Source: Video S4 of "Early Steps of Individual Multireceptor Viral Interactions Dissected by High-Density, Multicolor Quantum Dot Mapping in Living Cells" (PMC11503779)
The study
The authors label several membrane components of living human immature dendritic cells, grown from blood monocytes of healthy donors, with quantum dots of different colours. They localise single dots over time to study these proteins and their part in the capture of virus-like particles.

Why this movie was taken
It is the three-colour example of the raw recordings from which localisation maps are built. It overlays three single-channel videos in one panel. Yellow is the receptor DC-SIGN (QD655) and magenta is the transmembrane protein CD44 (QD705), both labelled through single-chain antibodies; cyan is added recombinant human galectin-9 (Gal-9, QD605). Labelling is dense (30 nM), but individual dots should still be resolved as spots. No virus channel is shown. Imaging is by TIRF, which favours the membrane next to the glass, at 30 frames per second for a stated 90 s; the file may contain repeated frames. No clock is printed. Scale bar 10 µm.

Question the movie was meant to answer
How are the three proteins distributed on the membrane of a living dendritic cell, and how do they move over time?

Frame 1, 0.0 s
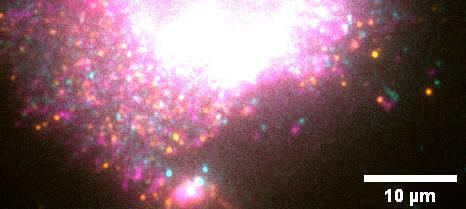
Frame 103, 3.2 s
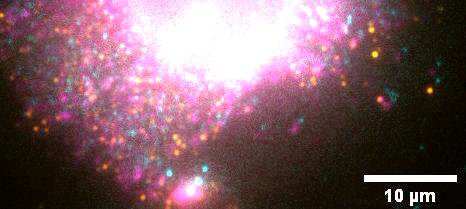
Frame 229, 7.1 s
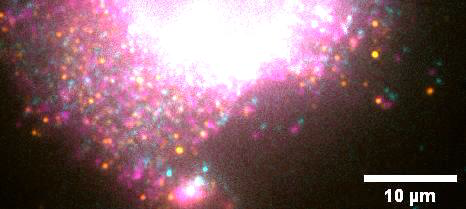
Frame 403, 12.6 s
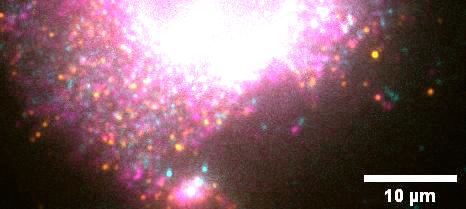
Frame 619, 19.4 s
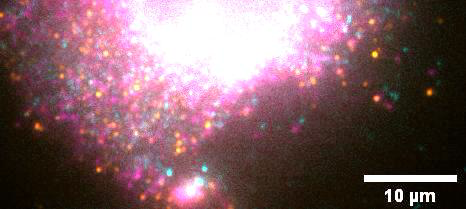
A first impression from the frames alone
Mobile CD44 and galectin-9 travel as shared units. In aligned data about 24% of lamellar CD44 tracks have a co-moving galectin-9 dot for at least 2 s, against 1-2% by chance; DC-SIGN pairs are rarer. Shared motion is stronger evidence than static overlap. It fits galectin-9 riding on CD44 glycans or crosslinking CD44, in line with the known interaction. DC-SIGN would then be a less frequent member of the unit.

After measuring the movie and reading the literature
Galectin-9 dots travel with CD44 and DC-SIGN dots
In one living dendritic cell, 239 of 789 tracked CD44 dots moved together with a galectin-9 dot for at least two seconds, but galectin-9 also paired with 189 of 909 or so DC-SIGN dots (189 of 906), so the unit is not specific to CD44, and whether the proteins or only their labels stick together is untested.

The deciding tests, label-only mixtures and lactose competition, are not among the movies, so the cause of the pairing stays open. What can be tested is whether the pairs exist.

They do, in the one cell with raw recordings. The colours are available as separate files. The published overlay is unregistered, with galectin-9 about 1.2 um from its CD44 position. After correction 239 of 789 lamellar CD44 tracks keep a galectin-9 dot within 0.2 um for at least 2 s, against 2.5% with shifted channels and 9% with a 9-s time shift. A registration measured only on the other side of the field gives the same 30%. Wandering dots pair as often as stationary ones, and displacements of mobile pairs correlate at 0.84 over 3.8 s. The percentage depends on track length, from 10% to 82%, so it is no stoichiometry.

Leakage is not the cause: partner brightness varies almost independently, 0.19 against 0.91 for simulated leakage, and a galectin-9-only dot leaves about 2% in the CD44 channel, in line with Figure S1.

The interpretation fares less well. Galectin-9 also accompanies 189 of 906 DC-SIGN tracks, and 108 of 789 CD44 tracks have a DC-SIGN partner. DC-SIGN is thus rarer with CD44 but a regular partner of galectin-9. Paired dots look slower than unpaired ones, which would suggest crosslinking, but chance pairs are just as slow: slow dots simply stay together longer. Most bright static dots outside the cell body are mixed-colour too. They may be cell remnants, but they also fit labels sticking to each other, since multiply biotinylated galectin-9 on streptavidin dots was added to cells already carrying the other streptavidin dots. A shared confinement zone or carrier is also possible.

In the one other cell, Video S5, excess proximity is small for every pair and largest for galectin-9 with DC-SIGN. Opaque drawing weakens that test, but the result did not repeat at similar strength.

In what I read and viewed, the source paper reports overlapping territories, coordinated exploration and a postulated galectin-9 link, yet calls nanoscale diffusion unrelated and counts virus-protein, not protein-protein, pairs. Galectin-9/CD44 binding in dendritic cells is known. What is left is a controlled co-moving count in one cell, and evidence that it is not CD44-specific.

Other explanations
1. Label bridging or mixed QD clumps, about 35%. For: all three probes are biotin/streptavidin QDs (Figure S2); Gal-9 was biotinylated at 20x with 5 free biotins per QD as blocker, and added after the other QDs with one wash; Gal-9 binding antibody-fragment glycans is possible (inference). Outside the cell body 5 of 6 CD44 peaks above 5 grey levels have Gal-9 within 2.3 px, the sixth at 3.2 px; one, (91,430), could be mostly QD655 leakage. All colour pairs being enriched also fits. Against: those dots may be cell remnants or thin processes; the authors titrated to single Gal-9/QD. Not excluded.
2. Shared confinement zone or membrane carrier, about 17%. For: 2 px is 0.2 um; the 9-s time shift leaves 0.05-0.09. Against: pairs travel several pixels together for 12-27 s. Carriers are not excluded.
3. Spectral leakage, <3%. Against: smoothed brightness correlation 0.19 in 140 pairs (48 negative) vs 0.91 for synthetic leak (0 negative); a Gal-9-only dot of 20.4 gives 0.4 in CD44; Figure S1 gives about 4% QD605 into 705 and 1% in reverse. For: CD44/Gal-9 median brightness correlates 0.39 across pairs and 0.11 within pairs, not zero. CD44/DC-SIGN needs more caution (about 8% in Figure S1), though a 129-level DC-SIGN dot leaks under 3%.
4. Chance crowding or misregistration, <1%.

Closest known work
Nearest: PMC11503779 (source, opened), same labels and cells, coordinated exploration and the Gal-9-linker postulate. Left as new: a per-track co-moving count with chance controls, in one cell, and that it is not CD44-selective. Its ref 15 (Gal-9/CD44 and DC-SIGN/CD44 co-patching), as cited in the source, was not found or opened and may hold more.
PMC12456409 (passages opened): Gal-9 co-precipitates with CD44 in human dendritic cells and its loss enlarges CD44 clusters; fixed-cell dSTORM, no co-tracking.
PMC5634555 (passages opened): added galectin-3 changes integrin mobility and clustering by single-particle tracking; different galectin and receptor, one colour followed.
PMC10060867, PMC8407585 (openings only): Gal-9/CD44 on NK cells and neutrophils. PMC5595841 (opening only): limits of streptavidin-QD labelling.

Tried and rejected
Pairing slows molecules: rejected, chance pairs are equally slow; only one of 12 classes, DC-SIGN with CD44 in short tracks (n=13), was slower than chance (p 0.016, uncorrected). Overlay as published: unregistered by about 1.2 um. Leakage and stuck dots: rejected. Partner-loss counting: few clean losses, uninformative. Simple cross-correlation of Video S5: showed no excess, but my colour masks exclude each other; replaced by a shift-and-occlude simulation with a 30%-pairs positive control. Checks returned nothing and were rerun faster.

